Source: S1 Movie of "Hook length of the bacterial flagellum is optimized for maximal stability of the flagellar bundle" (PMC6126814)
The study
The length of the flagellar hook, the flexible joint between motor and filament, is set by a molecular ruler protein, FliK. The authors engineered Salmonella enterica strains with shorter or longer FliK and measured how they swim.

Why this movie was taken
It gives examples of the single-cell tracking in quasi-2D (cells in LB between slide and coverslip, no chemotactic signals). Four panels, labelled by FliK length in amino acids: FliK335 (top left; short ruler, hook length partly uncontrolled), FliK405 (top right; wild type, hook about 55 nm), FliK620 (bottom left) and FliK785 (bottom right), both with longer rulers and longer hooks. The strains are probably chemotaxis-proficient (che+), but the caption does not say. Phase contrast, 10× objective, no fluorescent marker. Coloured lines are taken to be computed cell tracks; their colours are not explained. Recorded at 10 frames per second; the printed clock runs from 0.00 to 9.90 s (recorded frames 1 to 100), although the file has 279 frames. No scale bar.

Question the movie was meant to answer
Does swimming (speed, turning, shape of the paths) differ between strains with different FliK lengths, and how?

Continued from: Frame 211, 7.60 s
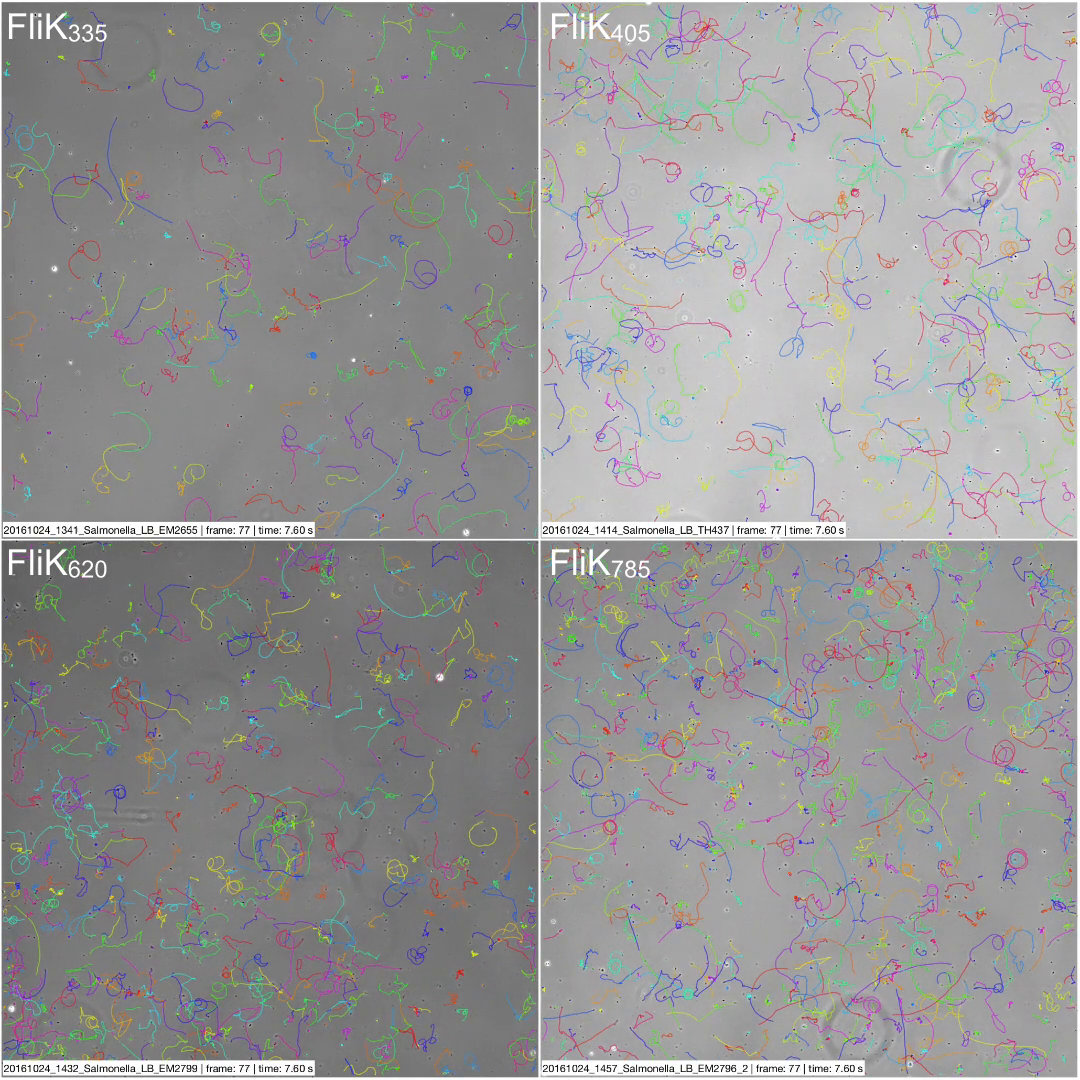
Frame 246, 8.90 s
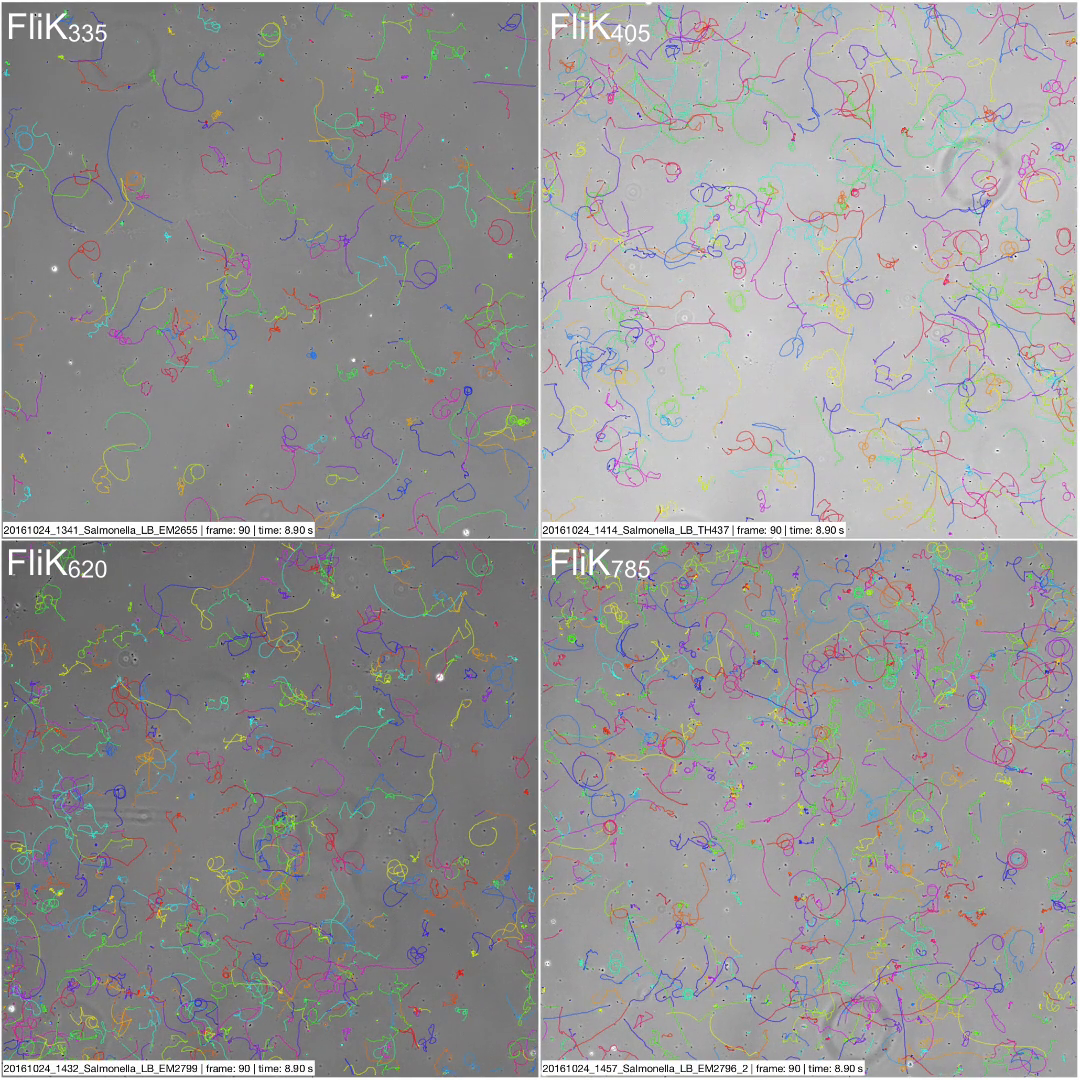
Swimmers of all four strains keep their bundles driven, and some now show that steady thrust need not give a steady turning radius. In FliK620, one cell extends an open arc into a spiral with no obvious kink. Its bundle probably stayed together while its distance from the glass changed, since wall drag bends a path less as the cell moves away; a gradual change in body or bundle shape could do the same.

A wild-type cell has added laps to a compact ring, so tight, repeated circling does not require an altered hook. FliK785 cells keep adding laps to smooth rings.

In FliK335, one cell makes a long, gently curving run while another adds a further loop beside its earlier ring. A FliK620 cell also lengthens a fairly straight run. Short and long hooks can thus still transmit enough torque for directed swimming in some cells, but on average those swimmers are slower than wild type, as they were at the start. The lasting gap suggests a property of the cells in each sample rather than a passing fluctuation.

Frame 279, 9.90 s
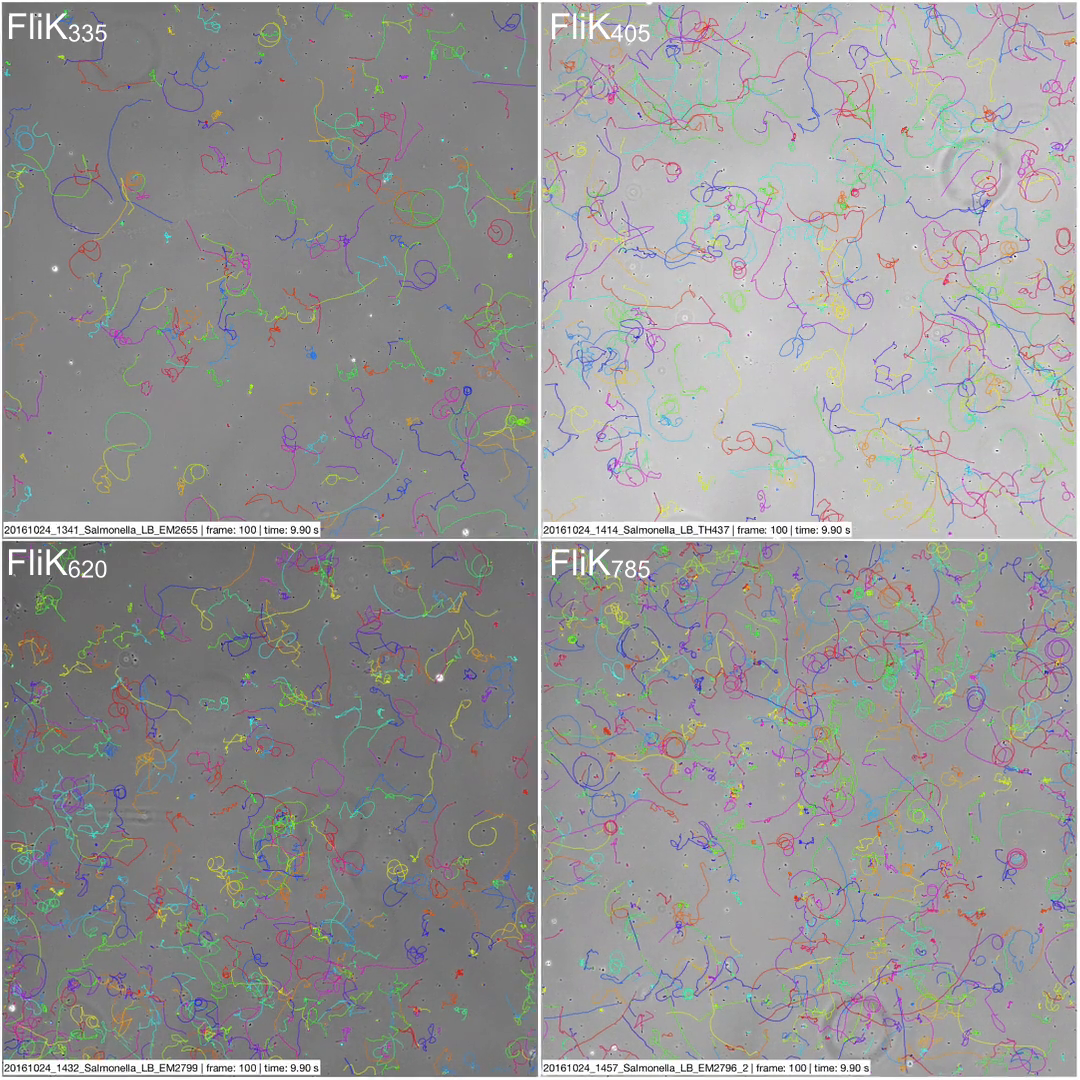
Cells of all four strains are still swimming in the last second. In FliK785, the cell that had shuttled back and forth along one arc carries that arc round into a nearly complete ring, with no obvious kink since its last reversal near 4.1 s. Its thrust has thus held steady for several seconds beside the glass, but the earlier reversals mean its motors need not have turned counterclockwise all along. A FliK335 cell extends a very wide arc, smooth since the start, to well over half a circle, so a short ruler does not prevent a turn of nearly ten seconds without a visible tumble. FliK620's spiral, by contrast, gains little because its cell slows and kinks sharply; it remains in view, so it probably tumbled or its bundle loosened.

Over the ten seconds, no ruler length abolishes propulsion, and each strain contains straight, curving and kinked swimmers, with circles of both senses, as expected if cells use both slide and coverslip. Smooth multi-lap rings catch the eye in FliK785, but per second of tracked swimming near-full circles are about as common in wild type and FliK335. Sharp turns are not more frequent in FliK620 than in wild type. What does differ is speed: wild-type swimmers have the highest median throughout, and FliK785's is the lowest in most intervals.

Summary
*Salmonella* swims by turning several helical filaments, each joined to its motor by a flexible hook. From other work, counterclockwise rotation gathers the filaments into a bundle for a run, and clockwise switching loosens it for a tumble. FliK sets hook length, so each strain tests a different joint.

At 0.00 s the cells are dispersed and no tracks are drawn. By 2.50 s cells of all four strains follow independent straight, curved or kinked paths, which excludes shared flow, and wild type already swims fastest. By 5.00 s loops close in every strain, probably where cells swim beside the glass, while one FliK785 cell has twice turned back along its own arc. By 7.60 s some FliK785 cells retrace smooth rings, some FliK620 cells make shifting rosettes and a FliK335 cell closes a wide ring. By 9.90 s a very wide FliK335 arc and repeated wild-type loops show that sustained turning is not confined to long hooks. Thrust persists throughout. Tumbles, bundles and hooks are inferred, not seen.

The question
The movie answers this partly. Some cells of every strain swim, and straight, curving and kinked paths occur at every ruler length (2.50 to 9.90 s). Tracking cells one by one shows a speed difference: over the first 3.5 s the median swimmer is about 15% slower than wild type in FliK335, 10% in FliK620 and 23% in FliK785, and wild type stays fastest to 9.90 s. Wild-type hook length therefore goes with the fastest swimming here, and both shorter and longer rulers with slower swimming. A too-short hook may hinder bundling and a too-long one may hold the bundle poorly, but the movie does not show the cause. Path shape separates the strains less than it seems by eye: near-full circles per second of swimming are similar in FliK335, wild type and FliK785, and sharp turns are not more frequent in FliK620 than in wild type. Sharp turns may be undercounted, because tracks tend to break there. Only one field per strain is shown, the panels have no scale bar, and only replicate samples could exclude differences between preparations.

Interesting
1. One FliK785 cell turns through hairpins near 1.3 and 4.1 s, retraces its arc, then circles steadily to 9.90 s. Curly-filament mutants, including *Salmonella*, also reverse without tumbling (PMC7522084), so this cell may have reversed its bundle intact. The retracing is clear; its cause and any link to hook length are guesses. High-speed imaging of labelled filaments would show it.

2. Some FliK620 cells turn persistently while their circle drifts, making rosettes (6.30 to 9.90 s), but wild-type rings also drift. Bundles may repeatedly loosen briefly, or wall distance may vary. I am sure of the pattern and unsure of its cause. Three-dimensional tracking, with locked-counterclockwise *cheY* mutants of each ruler length, would separate motor switching from wall distance and hook mechanics.

3. Ring size varies several-fold within a strain: one FliK335 cell repeats a tiny ring while another traces a very wide arc (9.90 s). Wall distance, cell length, flagellar number or uneven hook length could explain this. I am confident of the spread, not its source. Tracking single cells, then measuring their body length and labelled hooks and filaments, would test it.

